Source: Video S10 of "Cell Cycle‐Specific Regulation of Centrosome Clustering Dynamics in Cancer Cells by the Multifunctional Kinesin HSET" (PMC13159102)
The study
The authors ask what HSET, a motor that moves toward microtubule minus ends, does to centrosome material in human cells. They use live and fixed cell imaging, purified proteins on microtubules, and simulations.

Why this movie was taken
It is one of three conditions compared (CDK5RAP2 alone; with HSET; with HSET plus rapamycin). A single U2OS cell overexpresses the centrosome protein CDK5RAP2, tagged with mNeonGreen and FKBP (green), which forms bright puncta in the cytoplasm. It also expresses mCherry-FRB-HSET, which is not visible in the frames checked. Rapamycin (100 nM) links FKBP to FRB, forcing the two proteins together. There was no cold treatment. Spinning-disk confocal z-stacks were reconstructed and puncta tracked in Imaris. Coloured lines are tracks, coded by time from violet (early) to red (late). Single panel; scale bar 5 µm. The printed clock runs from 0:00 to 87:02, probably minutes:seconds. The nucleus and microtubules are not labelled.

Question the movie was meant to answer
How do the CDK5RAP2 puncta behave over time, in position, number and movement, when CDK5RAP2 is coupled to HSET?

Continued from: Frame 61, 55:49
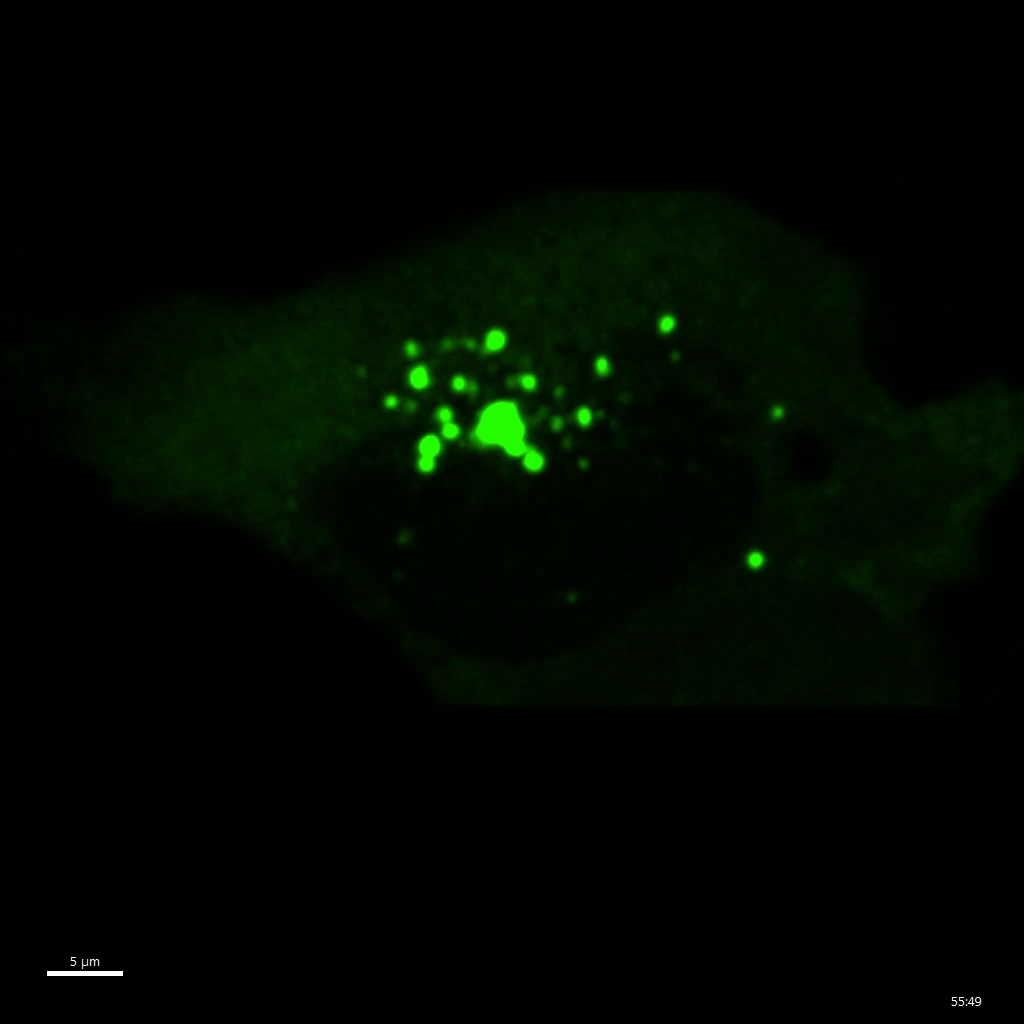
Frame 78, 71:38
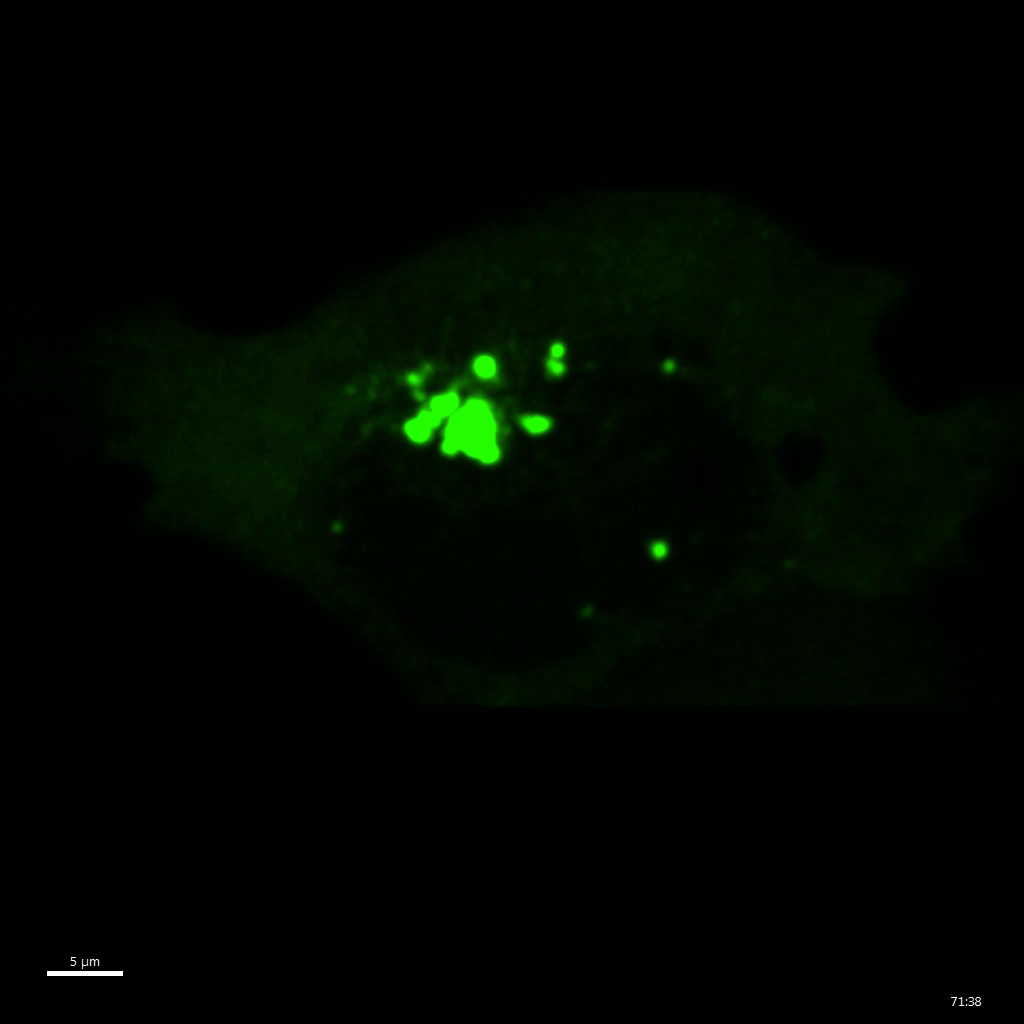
The CDK5RAP2 assemblies are condensing from a loose cluster into two multilobed masses, the hub and a left-hand one, now almost touching. The left oval incorporates its upper-left neighbours by about 69 min, while smaller bodies join the hub, so far fewer separate puncta remain. The hub moves about 2 µm toward this left group although the left cell margin retracts the opposite way. That argues against simple cell drift and favours mutual traction, as expected if linked HSET slides shared microtubules; dynein remains possible.

Long-range capture also reaches the holdouts. The far-right punctum stays put until about 61 min, then crosses the nuclear region at roughly 0.6 µm/min, closing from 19 to 14.5 µm and suggesting late engagement with a track. An upper-right punctum catches its inner neighbour by 66 min; the two briefly part and re-touch, so contact is reversible.

Irregular lobes persist, so coalescence still lags docking. A faint lower-left punctum moves outward, showing that capture remains incomplete.

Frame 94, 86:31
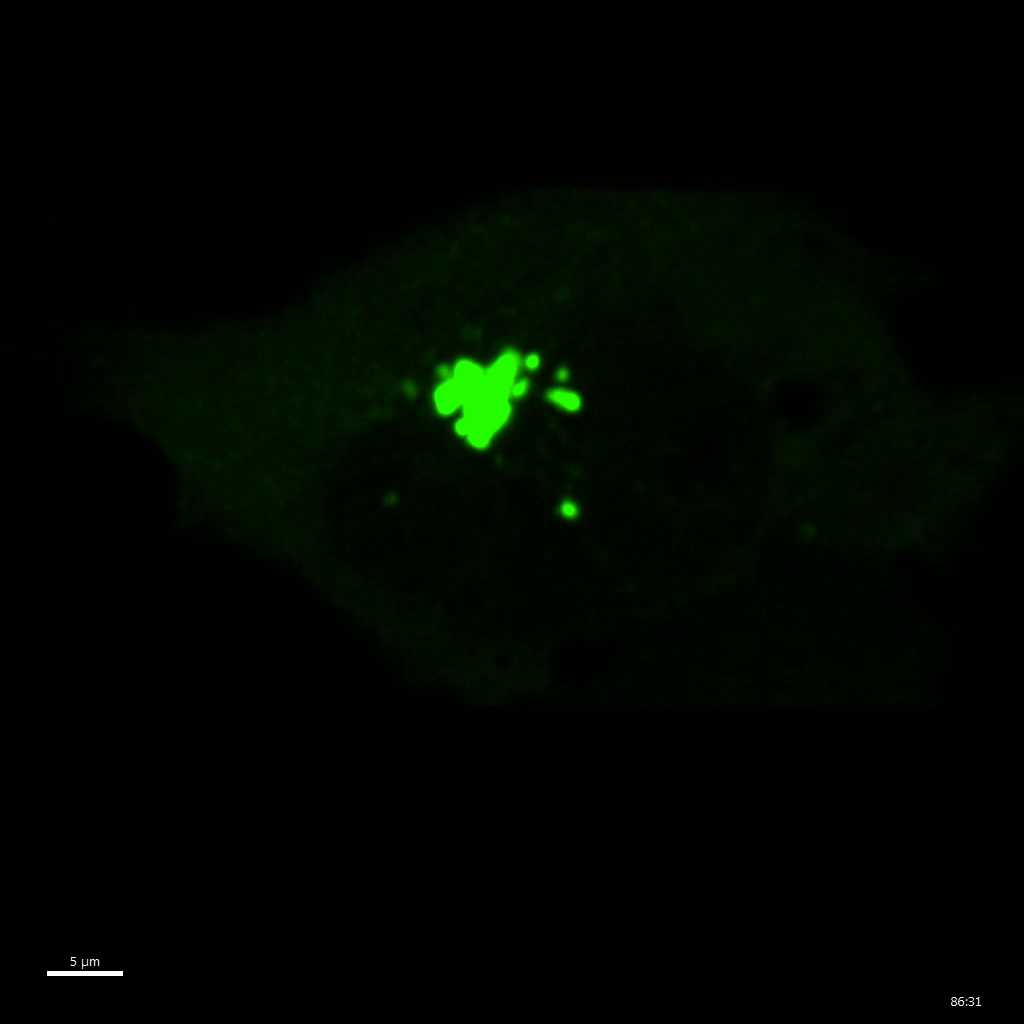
The CDK5RAP2 assemblies have now largely condensed into one lobed mass about 6 µm across. The left mass joins the hub by 74 min, and the round upper punctum stretches toward it, docks by 76 min and is absorbed by 79 min. Lobes persist, so docking still outpaces coalescence, as expected for viscous or gel-like material.

Long-range transport continues: the upper-right punctum closes from about 14 to 6 µm and the far-right one from 14.5 to 9.5 µm, at 0.3–0.5 µm/min. The upper pair separates and its inner member reaches the hub's edge. The faint lower-left punctum, which I saw moving outward, reverses after about 82 min. Another faint one below the hub runs about 4 µm to the far-right punctum after 83 min and vanishes against it, so travelling assemblies also collect cargo. The elongated right-hand punctum retreats from about 4 to 6 µm, with the upper-right one now beside it, so local attachments may still compete.

About two dozen puncta have become one dominant cluster with a few satellites, fitting minus-end pulling by linked HSET. Dynein remains possible, since neither motor is seen.

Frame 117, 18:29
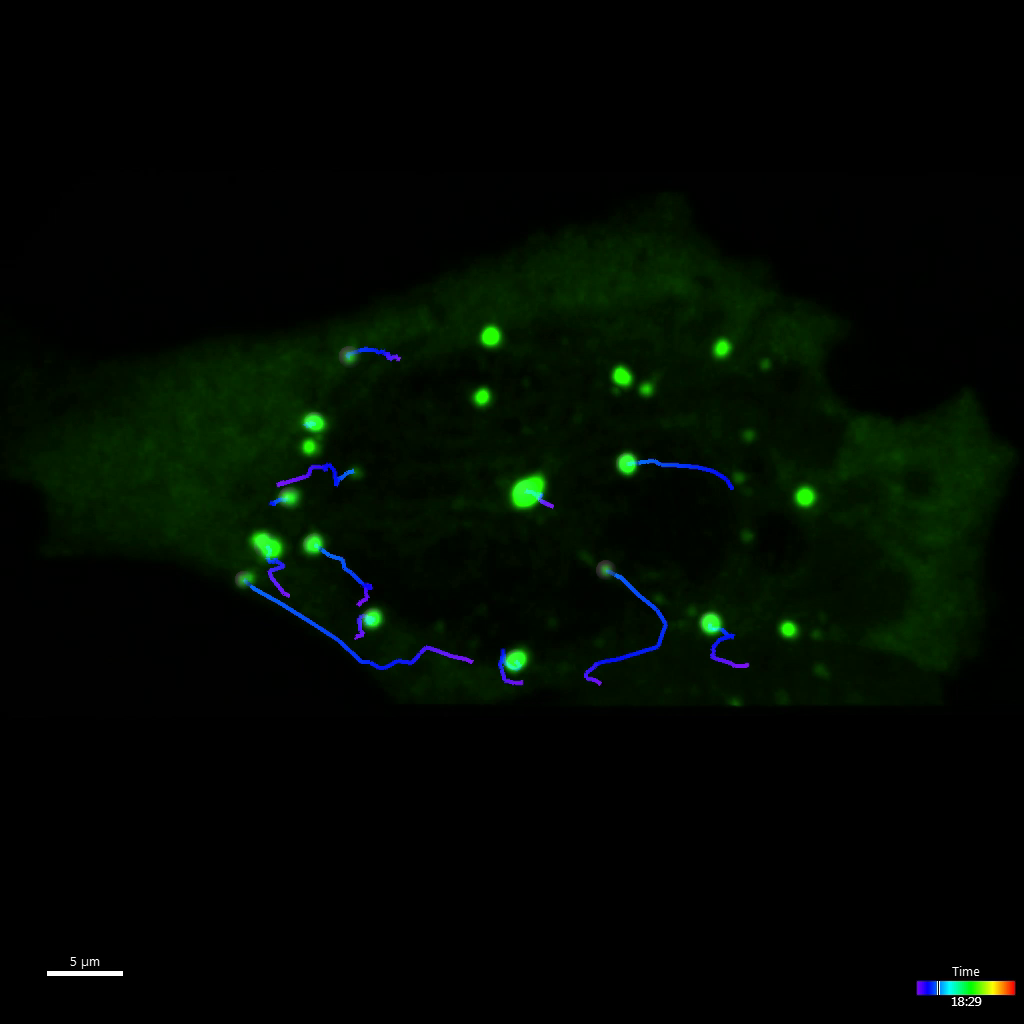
The recording has restarted with tracks, so the return of scattered CDK5RAP2 assemblies is a replay, not dispersal of the final mass. The paths show that early motion mixes local searching with directed transport. The small lower-edge punctum wanders, then runs straight for about 5.4 µm between 15:11 and 18:29 (roughly 1.6 µm/min). The large right-hand one follows a smooth arc to within about 7 µm of the hub. Another small punctum first moves sideways, then turns sharply toward the hub. Such persistence and turning suggest puncta catching or switching microtubules, moved by linked HSET or dynein.

Traffic is not yet all hubward. A left punctum travels about 5 µm toward its local group without nearing the hub, and an upper-left one moves outward, supporting competing attachments. The lower punctum doubles back with little net gain. The hub itself has shifted about 2 µm leftward, so it is no fixed anchor. Only some puncta carry tracks, so these paths may not represent all.

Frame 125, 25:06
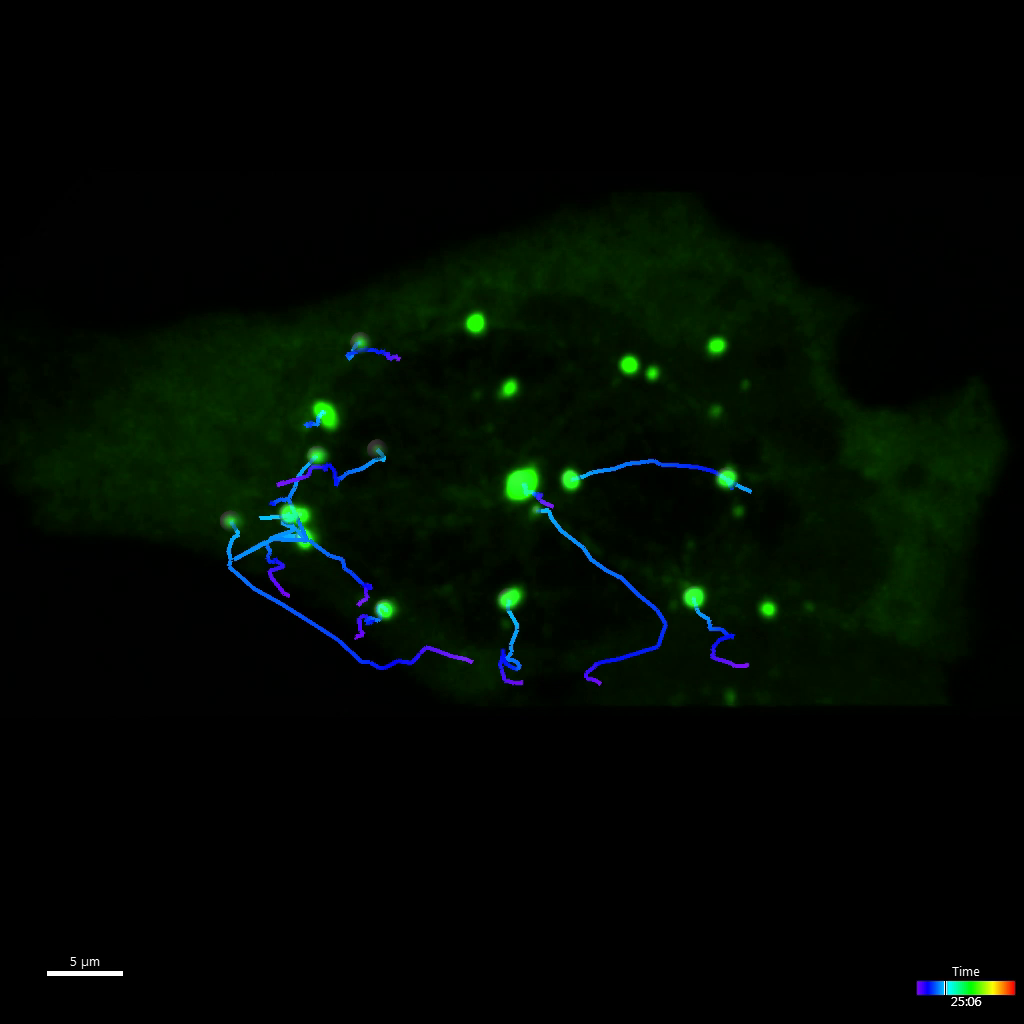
In this replay, the CDK5RAP2 assemblies switch between weak motion and sustained hubward transport at different times, as if each engages a microtubule track separately. The lower punctum's path loops locally, then straightens after about 21:47 and covers some 3 µm at roughly 1 µm/min. The large right-hand neighbour closes steadily from about 7 to 3 µm, and the small lower punctum reaches the hub's edge by about 24:16. The far-right punctum advances about 5 µm, then pauses. Linked HSET or dynein could power these runs, with pauses from detachment or competing attachments.

The left centre still captures cargo independently: its approaching punctum contacts the pair by 22:37, making a tight trio, while a nearby small punctum departs toward the upper-left pair, now touching. The straight links across this group appear between puncta that did not make those journeys, so they probably reflect tracking ambiguity in crowded material rather than rapid transport.

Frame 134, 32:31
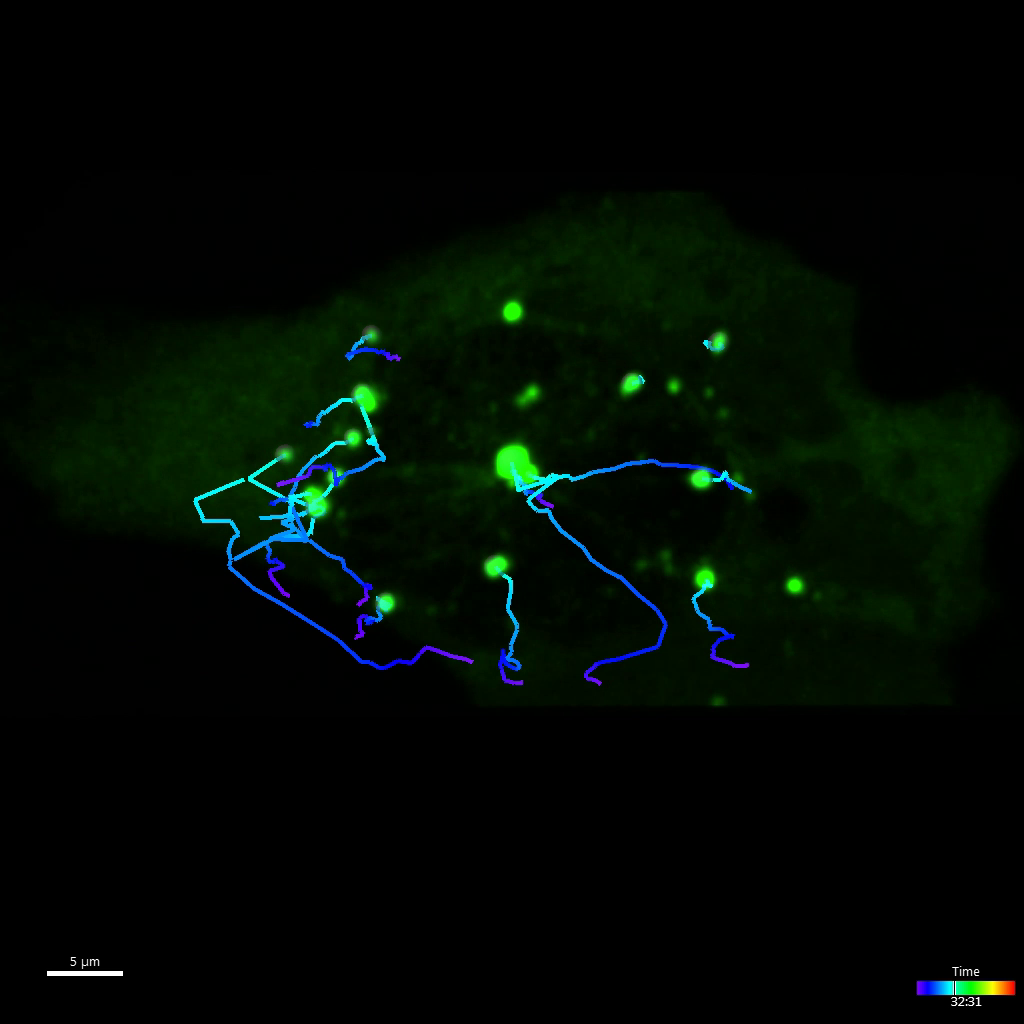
The central hub now consolidates local cargo while its pull reaches the left of the cell. In this replay, its large neighbour closes from about 3 µm, touches by roughly 31 min and remains a lobe, confirming that docking precedes coalescence. The tracks zigzag here because two arriving CDK5RAP2 assemblies become hard to tell apart, so the kinks are not back-and-forth transport.

On the left, the upper pair and the small punctum below it each move about 3 µm closer to the hub. The trio also advances 2–3 µm but comes apart as it does so: two members join into a doublet while the third pulls ahead toward the hub. The small edge punctum travels outward until 28:24, then reverses and covers over 6 µm inward at about 1.6 µm/min. Linked HSET or dynein capturing a new microtubule could explain such a reversal.

The lower punctum moves about 2 µm while the hub shifts over 1 µm the same way, so it gains less than 1 µm. The two lower-right puncta still fall behind, so coupling remains uneven.

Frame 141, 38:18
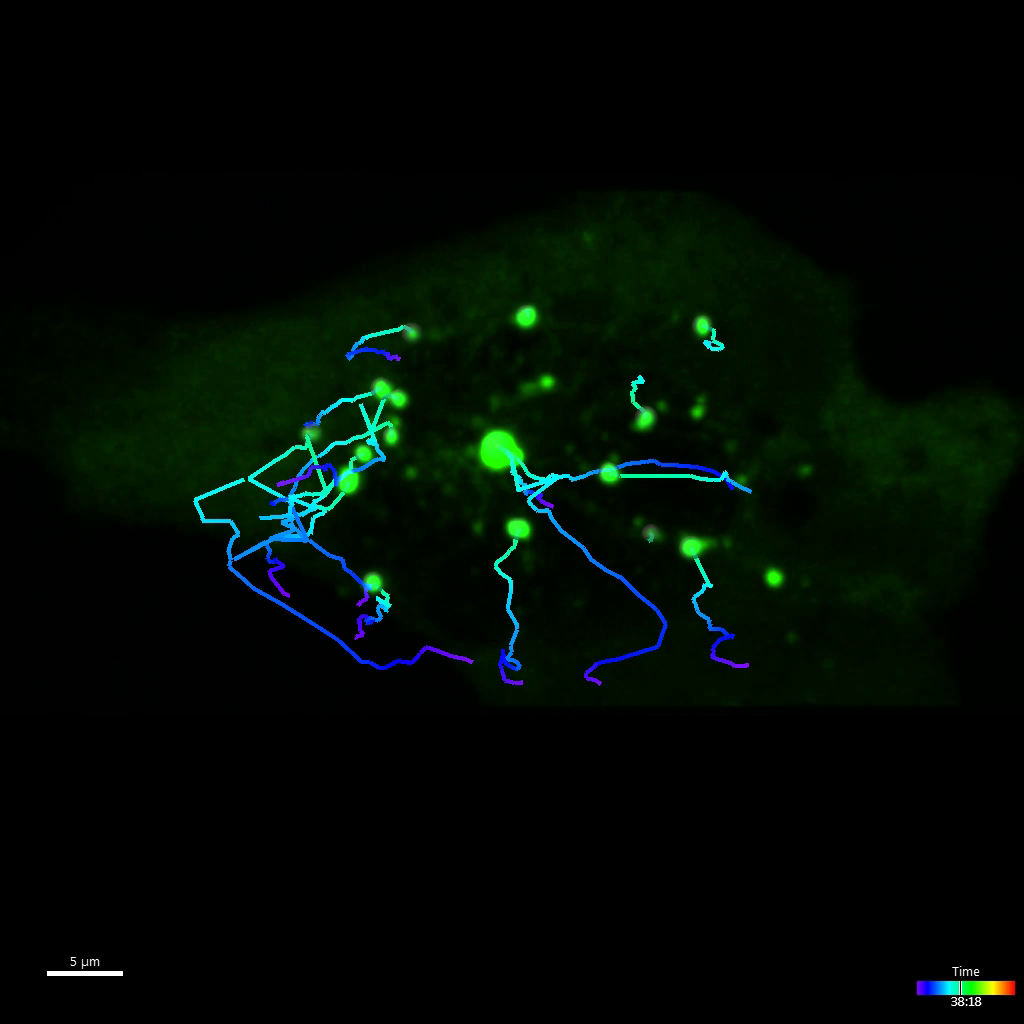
The hub keeps winning CDK5RAP2 cargo, but in bursts: the right-hand punctum barely moves until about 35:00, then follows an almost straight track, covering 3.4 µm by 36:39 (a little under 2 µm/min) before slowing below 1 µm/min. A quiet wait, a fast run and a slowdown suggest a motor-laden assembly catching a microtubule, then meeting more drag or opposing attachments. Linked HSET or dynein could power it.

The hub itself shifts about 1.2 µm toward the left group, whose oval advances 2.5 µm, so their gap closes by about 3 µm. Mutual traction would fit. One member of the former trio leads the oval hubward by about 2 µm, showing that touching puncta can still be moved separately.

The nearer lower-right assembly moves 2.3 µm but barely gains, because the hub recedes. The inner upper-right punctum instead moves 2.4 µm almost sideways to the hub, so some cargo probably follows other tracks.

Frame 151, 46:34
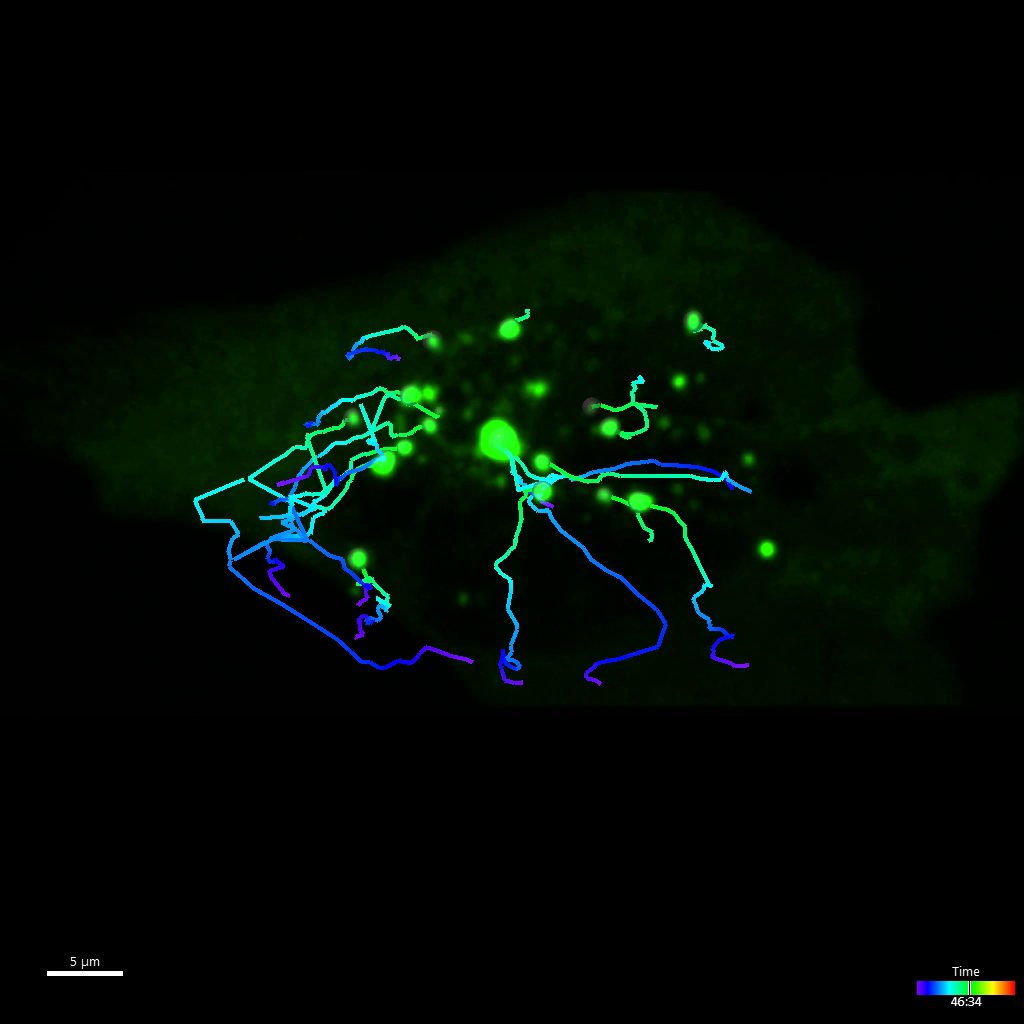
The hub now pulls CDK5RAP2 cargo from several directions at once, but its neighbours also seem to act on each other. The right-hand punctum waits until about 41 min, then closes from 7.4 to 3.2 µm in spurts of about 1 µm/min. The lower one comes within 3.7 µm by 44:05, then swings sideways toward it and ends 4.4 µm from the hub, with the pair 2 µm apart. If the tracks assign them correctly, linked HSET may be crosslinking microtubules between them before docking.

The nearer lower-right punctum gains about 4 µm, following the path of a smaller one; after 44:55 both advance about 2 µm, as if sharing a track. The left oval gains over 2 µm.

The inner upper-right punctum, which I saw moving sideways, turns hubward (9.9 to 7.3 µm), consistent with a switched track. The upper one also approaches. The outer upper-right and lower-left puncta make no net gain, so coupling remains uneven, and dynein remains possible.

